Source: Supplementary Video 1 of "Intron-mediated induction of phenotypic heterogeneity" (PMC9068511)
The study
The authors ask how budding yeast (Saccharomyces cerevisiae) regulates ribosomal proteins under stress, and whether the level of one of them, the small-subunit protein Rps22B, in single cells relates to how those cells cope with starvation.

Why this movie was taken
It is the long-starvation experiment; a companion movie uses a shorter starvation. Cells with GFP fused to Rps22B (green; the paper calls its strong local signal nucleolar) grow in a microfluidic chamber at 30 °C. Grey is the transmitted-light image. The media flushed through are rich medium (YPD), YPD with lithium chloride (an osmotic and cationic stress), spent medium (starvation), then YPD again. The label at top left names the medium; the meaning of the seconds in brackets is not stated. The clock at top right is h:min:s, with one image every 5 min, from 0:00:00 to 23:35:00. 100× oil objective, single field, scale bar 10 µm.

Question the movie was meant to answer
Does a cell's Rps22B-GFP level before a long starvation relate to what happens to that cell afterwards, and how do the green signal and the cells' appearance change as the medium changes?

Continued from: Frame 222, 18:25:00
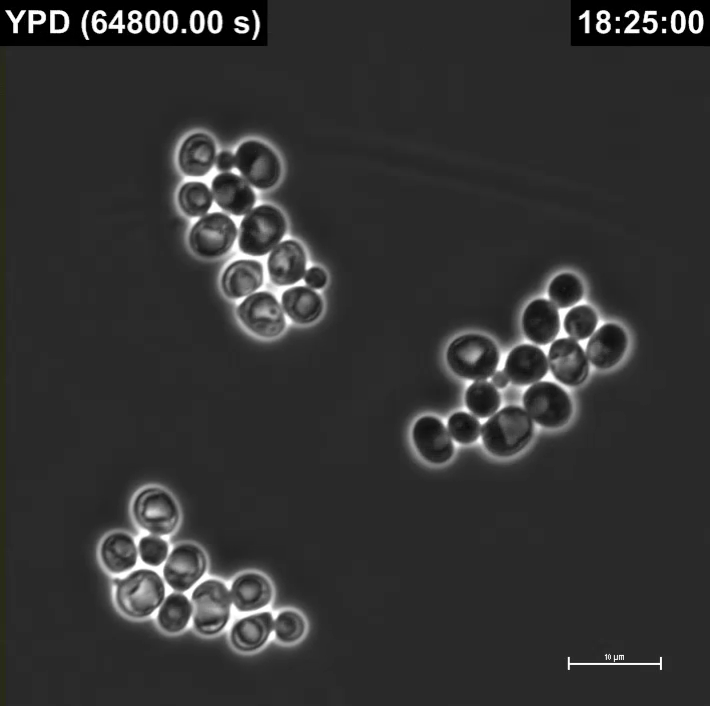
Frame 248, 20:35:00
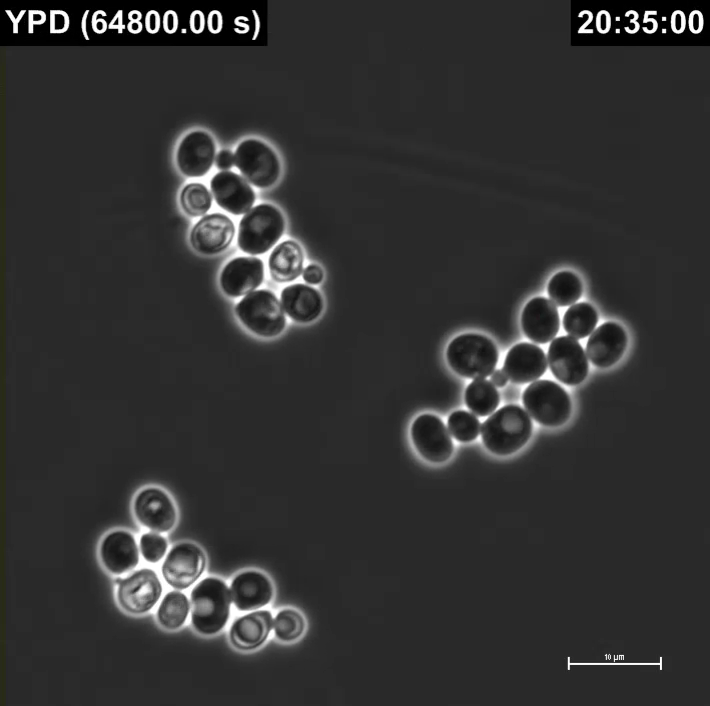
The starved cells are splitting into two fates in rich medium: some recover late, while others collapse. In the upper cluster, the top-left cell is dark by about 19:05, the lower-left cell darkens from about 19:15 and is dark by 20:00, and the bottom mother, despite its mottled vacuole, by 20:35. In the lowest cluster the right-hand mother and her bud darken together from 18:30, and the left daughter by about 18:50, so slow response was not failure.

Collapse is abrupt and often shared. The lowest cluster's large mother pales at 18:35. At 18:50 the upper cluster's left mother pales with the bud beside her, and the lowest cluster's top cell pales with its bud and then shrinks. Another upper cell and its small bud follow at 19:15, and a lowest-cluster cell and the bud touching it at 20:35. Each pair changes within one 5 min step, which fits membrane failure spreading through a still-open neck. The large mother's left daughter, which already had its own nucleolus before starvation, survives her and darkens, as expected once a septum separates them. Sudden paling is probably death, though no viability marker confirms it.

All right-cluster cells stay dark, so lineage may bias fate, but neighbours elsewhere diverge. No new bud emerges, and Rps22B-GFP remains invisible over 2.5 h after refeeding, which further argues against acid quenching.

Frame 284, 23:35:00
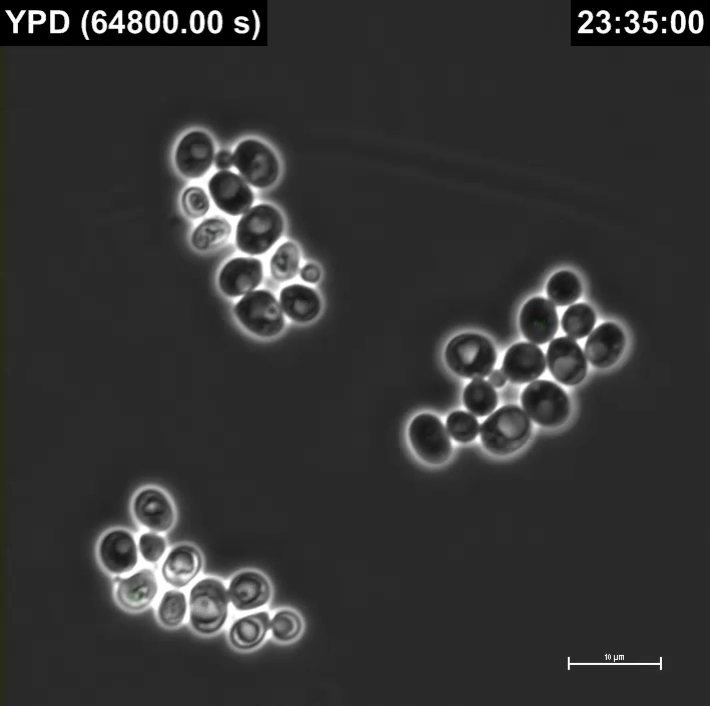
After more than 5.5 hours of refeeding, the cells still have not re-entered the division cycle. All 35 bodies persist with no new bud, whereas the unstressed population nearly doubled in 90 min. The right cluster does enlarge slowly, by about 3% in outline since 18:25, so its intact cells are probably taking up material or water without reaching Start. Many dark cells develop clearer, rounder vacuoles, including the right cluster's left and bottom mothers.

Others deteriorate. The upper cluster's pale cells shrink and distort further, supporting loss of contents and death. In the lowest cluster the right-hand mother, dark at 20:35, acquires a granule in her vacuole by about 22:05 and pales through 23:35; the bud attached to her, which had darkened with her, pales in step. Darkening was therefore not secure evidence of recovery.

Rps22B-GFP stays undetectable in almost all cells. A compact spot appears in the right cluster's upper-left cell at about 22:10, peaks near 22:30-22:40 and is still faintly present at 23:35, so it lasts over an hour and is probably returning nucleolar protein. This was one of the brightest cells before starvation. The diffuse signal rising from about 22:45 in the lowest cluster's large pale mother looks more like autofluorescence of a dying cell.

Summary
In rich medium, ribosome production and division run together: Rps22B-GFP marks a nucleolar patch, each bud receives one near anaphase, and three budded cells become about 20 bodies by 3:05. Lithium from 3:00 slows growth without arresting it. Rps22B-GFP then diverges: between 4:00 and 5:40 the summed signal falls by about a third in the upper cluster and nearly a half in the right one, but rises in the lowest, and bright cells sit beside faint ones.

At the switch to starvation at 6:00 the cells swell by about 3% as lithium washes out, stop growing within 10 min, and lose about 70% of the signal within 25 min; none is detectable from 8:20. Falling TORC1 and PKA activity probably cuts the supply of new Rps22B while existing protein leaves or is degraded. All 35 bodies then stay arrested, many with small buds, while vacuoles remodel and the cells slowly pale. After refeeding at 18:00, many cells darken within hours, while others pale abruptly or shrink, and probably die. No cell forms a new bud by 23:35, so intact, dark cells have not yet shown that they can divide.

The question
Partly. Bright cells more often fare badly here. Of the nine cells with the most signal over 4:45-6:00, five have paled or collapsed by 23:35; of 14 dimmer ones, two have, and one of those had brightened shortly before starvation. In the upper cluster the two cells with the most signal just before starvation are the large cells that die in appearance. But lineage confounds this strongly: nine of ten bodies in the lowest cluster fail, four of 12 in the upper, and none of 13 in the right, where three bright cells, the upper-left one and two mothers, stay intact. A dim lowest-cluster cell also fails. Shared buds and small numbers add doubt, and no viability marker confirms death. The medium effects are clearer: divergence in lithium (4:00 to 5:40), shared signal loss (6:00 to 8:20), steady paling and vacuole remodelling (to 17:55) and split fates (18:25 to 23:35).

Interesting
Cells keep intact outlines through 12 hours of starvation and many collapse only after refeeding, often with the attached bud. Four mother-bud pairs pale within the same 5 min step, while a daughter that already had its own nucleolus outlives its mother. Sudden nutrients may kill weakened cells, and an open neck may spread the failure. The shared timing is clear; the cause is uncertain. Add a death dye and a septum marker, and compare refeeding with continued starvation.

Dark appearance returns without a clear return of nucleolar Rps22B-GFP, except a small spot in one previously bright cell after about four hours. In the companion movie, after eight hours of starvation, signal that had vanished returns in a few cells from about 45 min after refeeding, and some of them go on to grow and divide. The loss is therefore reversible, and here the longer starvation probably leaves cells too depleted to rebuild ribosome supply quickly. Image Rps22A, rRNA synthesis and a pH sensor together over graded starvation times.

Small buds stay frozen for hours, so many cells stop mid-cycle rather than in unbudded G1. Lithium-slowed cells may lack resources to finish. The frozen buds are clear, but the arrest stage is unknown. Label spindles and replication markers, and repeat starvation without lithium, scoring survival by stage.

